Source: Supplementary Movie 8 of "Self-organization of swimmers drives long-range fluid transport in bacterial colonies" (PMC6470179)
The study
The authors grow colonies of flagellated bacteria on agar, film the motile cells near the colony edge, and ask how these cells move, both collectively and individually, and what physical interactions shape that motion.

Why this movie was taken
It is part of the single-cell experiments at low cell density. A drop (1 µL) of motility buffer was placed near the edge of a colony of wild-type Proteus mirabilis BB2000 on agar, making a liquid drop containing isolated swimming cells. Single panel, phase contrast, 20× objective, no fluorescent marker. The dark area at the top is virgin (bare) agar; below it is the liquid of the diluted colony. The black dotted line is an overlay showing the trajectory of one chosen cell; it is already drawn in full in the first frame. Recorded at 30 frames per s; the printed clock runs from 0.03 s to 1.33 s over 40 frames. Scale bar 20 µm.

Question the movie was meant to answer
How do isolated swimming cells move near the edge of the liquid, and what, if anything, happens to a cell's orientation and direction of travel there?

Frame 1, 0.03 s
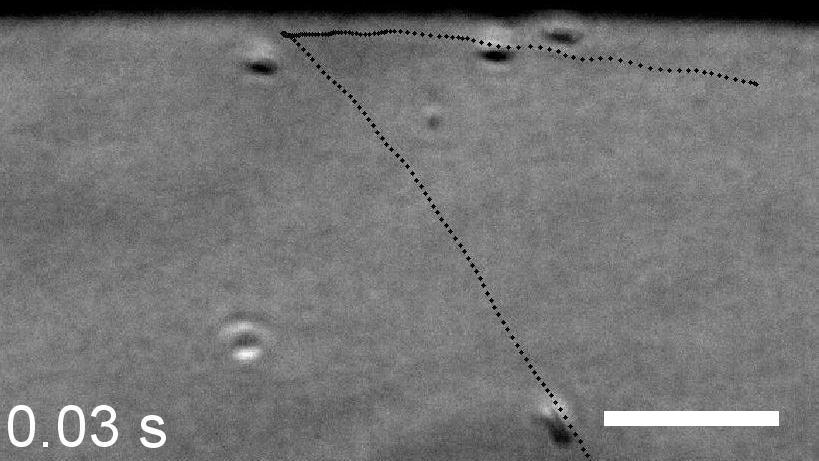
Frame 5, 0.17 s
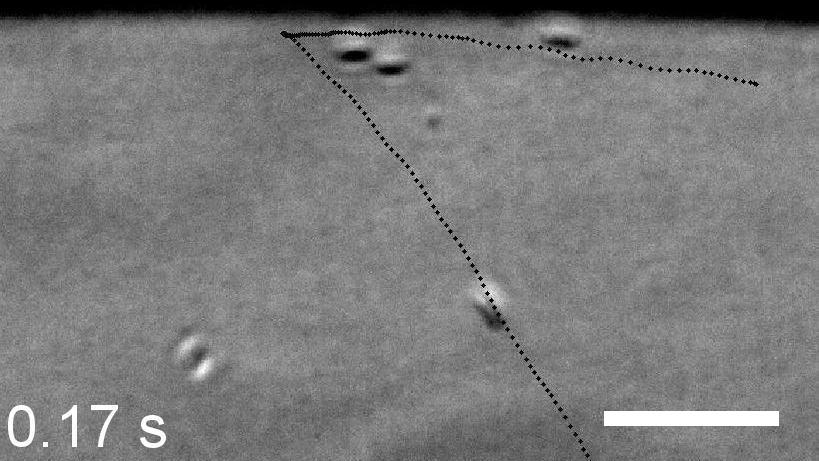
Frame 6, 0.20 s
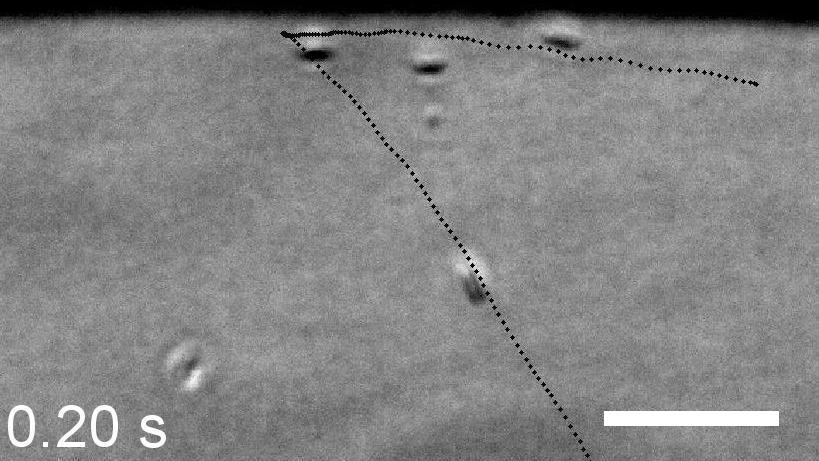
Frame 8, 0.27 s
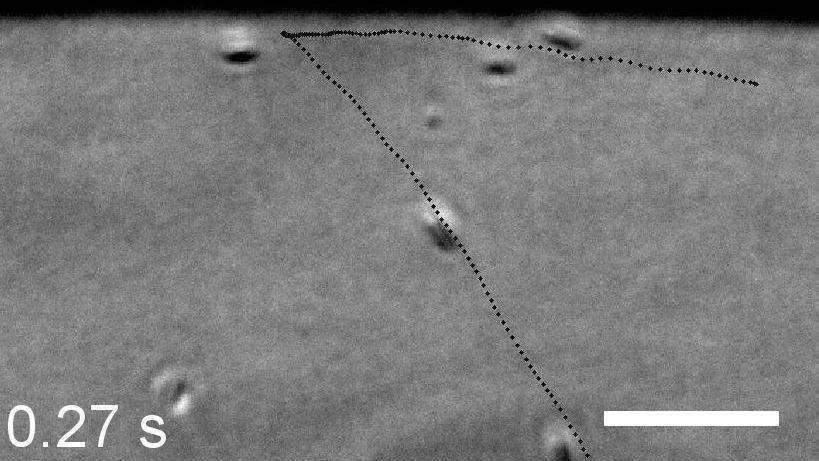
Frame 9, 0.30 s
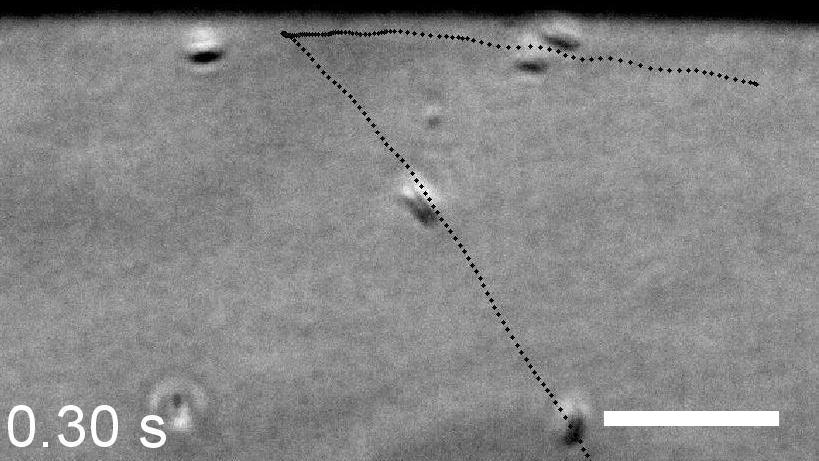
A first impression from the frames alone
The tracked cell turns the long way round, against both its incoming curvature and the shortest route to alignment. Seen in frames: during approach the heading flattens by roughly 10° toward the cell's original along-edge direction, a weak counterclockwise bend as displayed. At the rim the body lies about 35-40° from parallel in that same direction, so a small further turn would align it. Instead it turns clockwise through perpendicular and aligns the opposite way, well over 100° in all. Inference: a purely achiral alignment torque, steric or capillary, would be expected to take the short route. An extra torque with a fixed sense is therefore plausible, for example the counter-rotating body rolling on the agar once the front is squeezed in the wedge. It is not a simple continuation of the cell's free-swimming curvature, because the sign is opposite.

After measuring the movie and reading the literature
Edge-stalled bacterium turns clockwise, the long way round
A swimming bacterium that hits the rim of its drop at a slant turns clockwise through more than 100 degrees instead of taking the shorter turn the other way, which is the fixed turning preference that the paper itself reports, counts and models.

The tracked Proteus cell does what the first reader describes. It approaches up and to the left with a weak counterclockwise bend, about 10 degrees over the resolved approach (95% interval 3.6 to 16.8). It stalls at the rim with its body roughly 30 degrees from parallel by body axis, or 49 by its track. Then, instead of closing that gap, it swings clockwise through perpendicular and leaves to the right: about 120 degrees by frame 24, 137 by frame 27. Phase shading may bias the axis by 10-15 degrees, not the sense.

Cause cannot be tested in these movies. The sense repeats: 3 of 3 filmed encounters (Movies 8, 9 and 10; three species) turn clockwise. But all three arrive from the same side, so they cannot separate a fixed sense from mirror symmetry.

The paper can, and does. This cell is its Fig. 3a,b example. Fig. 3c shows 31 trajectories from both sides, and Fig. 3e shows every cell below 1.75 radians going clockwise, about three quarters at 1.9-2.3, half near 2.5, and all counterclockwise nearer pi. That asymmetry fits a chiral torque competing with achiral alignment. This cell, at about 2.3-2.6 radians, is in the mixed zone, so its long-way turn is one of two common outcomes there. The text and Supplementary Fig. 4 model a chiral torque from the bundle near the agar. The reader's extra fixed-sense torque is thus the paper's own main single-cell result.

Two parts of the reader's reasoning need changing. Opposite incoming curvature is not evidence for a separate torque: of six other tracks here, two curve clockwise and four counterclockwise. And the suggested mechanism, the body rolling on agar, was raised by a reviewer and rejected by the authors, who say body friction would turn the cell counterclockwise.

That rejection seems to need the front pole as pivot. In 3 of 3 encounters the front end instead slides along the rim: 4.7 um in Movie 8, and 7-17 px in Movie 9 while a point 14-15 px behind the body centre moves 2-3 px; Movie 10 by eye only. Later Movie 9 windows show no still point. Drift, rim flow or tilt could imitate this, so body rolling is neither shown nor excluded.

A side note: four overlay dots per frame and about 108 um/s by the clock suggest that printed time may be compressed about fourfold; angles are unaffected.

Verdict: real, correctly read in essence, already reported. Nearest other paper opened: PMC13078776, same chirality at solid sidewalls.

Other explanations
1. Purely achiral steric or capillary alignment: about 0.03 as sole cause. Test: outcomes mirrored about pi/2; Fig. 3e contradicts. Probably the competing term for shallow left-going arrivals (inferred).
2. Tumble or motor reversal while stalled: about 0.05. A random turn should not give 3 of 3 the same sense plus Fig. 3e; bundle stays aligned in Movie 9. Flagella are not visible in Movies 8 and 10, so untested there.
3. Continuation of free-swimming curvature: about 0.05 for this cell, whose approach bend is opposite. This does not argue against the agar torque: of 6 other tracks in this field, 2 curve clockwise (-7.4, -0.9 deg/frame) and 4 counterclockwise (+1.4 to +14.4). Sense may depend on height between agar and air (inferred, height not measured).
4. Neighbours or rim flow: about 0.05. No neighbour touches the cell in frames 17-21; flow cannot be tested without a free tracer.
5. Tracking noise or splice: about 0.02.

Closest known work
PMC6470179 (source; opened): same cell, same clockwise bias, counted by angle and modelled. Left as new: only this cell's incoming bend and the sliding front end. 
PMC13078776 (opened): E. coli in microfluidic lanes; clockwise surface swimming plus sidewall alignment makes cells keep to the right-hand wall. Same chirality principle; solid sidewalls, not a contact line, and no stall-and-pivot in the parts read. 
PMC4438609 (abstract only): simulated circle sense depends on surface slip. DiLuzio 2005 and Lauga 2006 known only as cited in PMC13078776.

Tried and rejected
Blob tracking failed first (bad normalisation), redone. Movie 10 segmentation failed in the rim shadow, frames 10-11; its lever is discarded. Movie 9 micrometre values discarded: the described bar gives implausible lengths. Movie 9 bundle-end length discarded: it sits at the search limit. Dark-to-bright vector rejected as an orientation cue: it stays near 100 deg whatever the body does. Reader's argument that opposite incoming curvature implies a separate torque: not upheld. The other nine movies were not opened; they show dense colonies or tracers, by their descriptions.

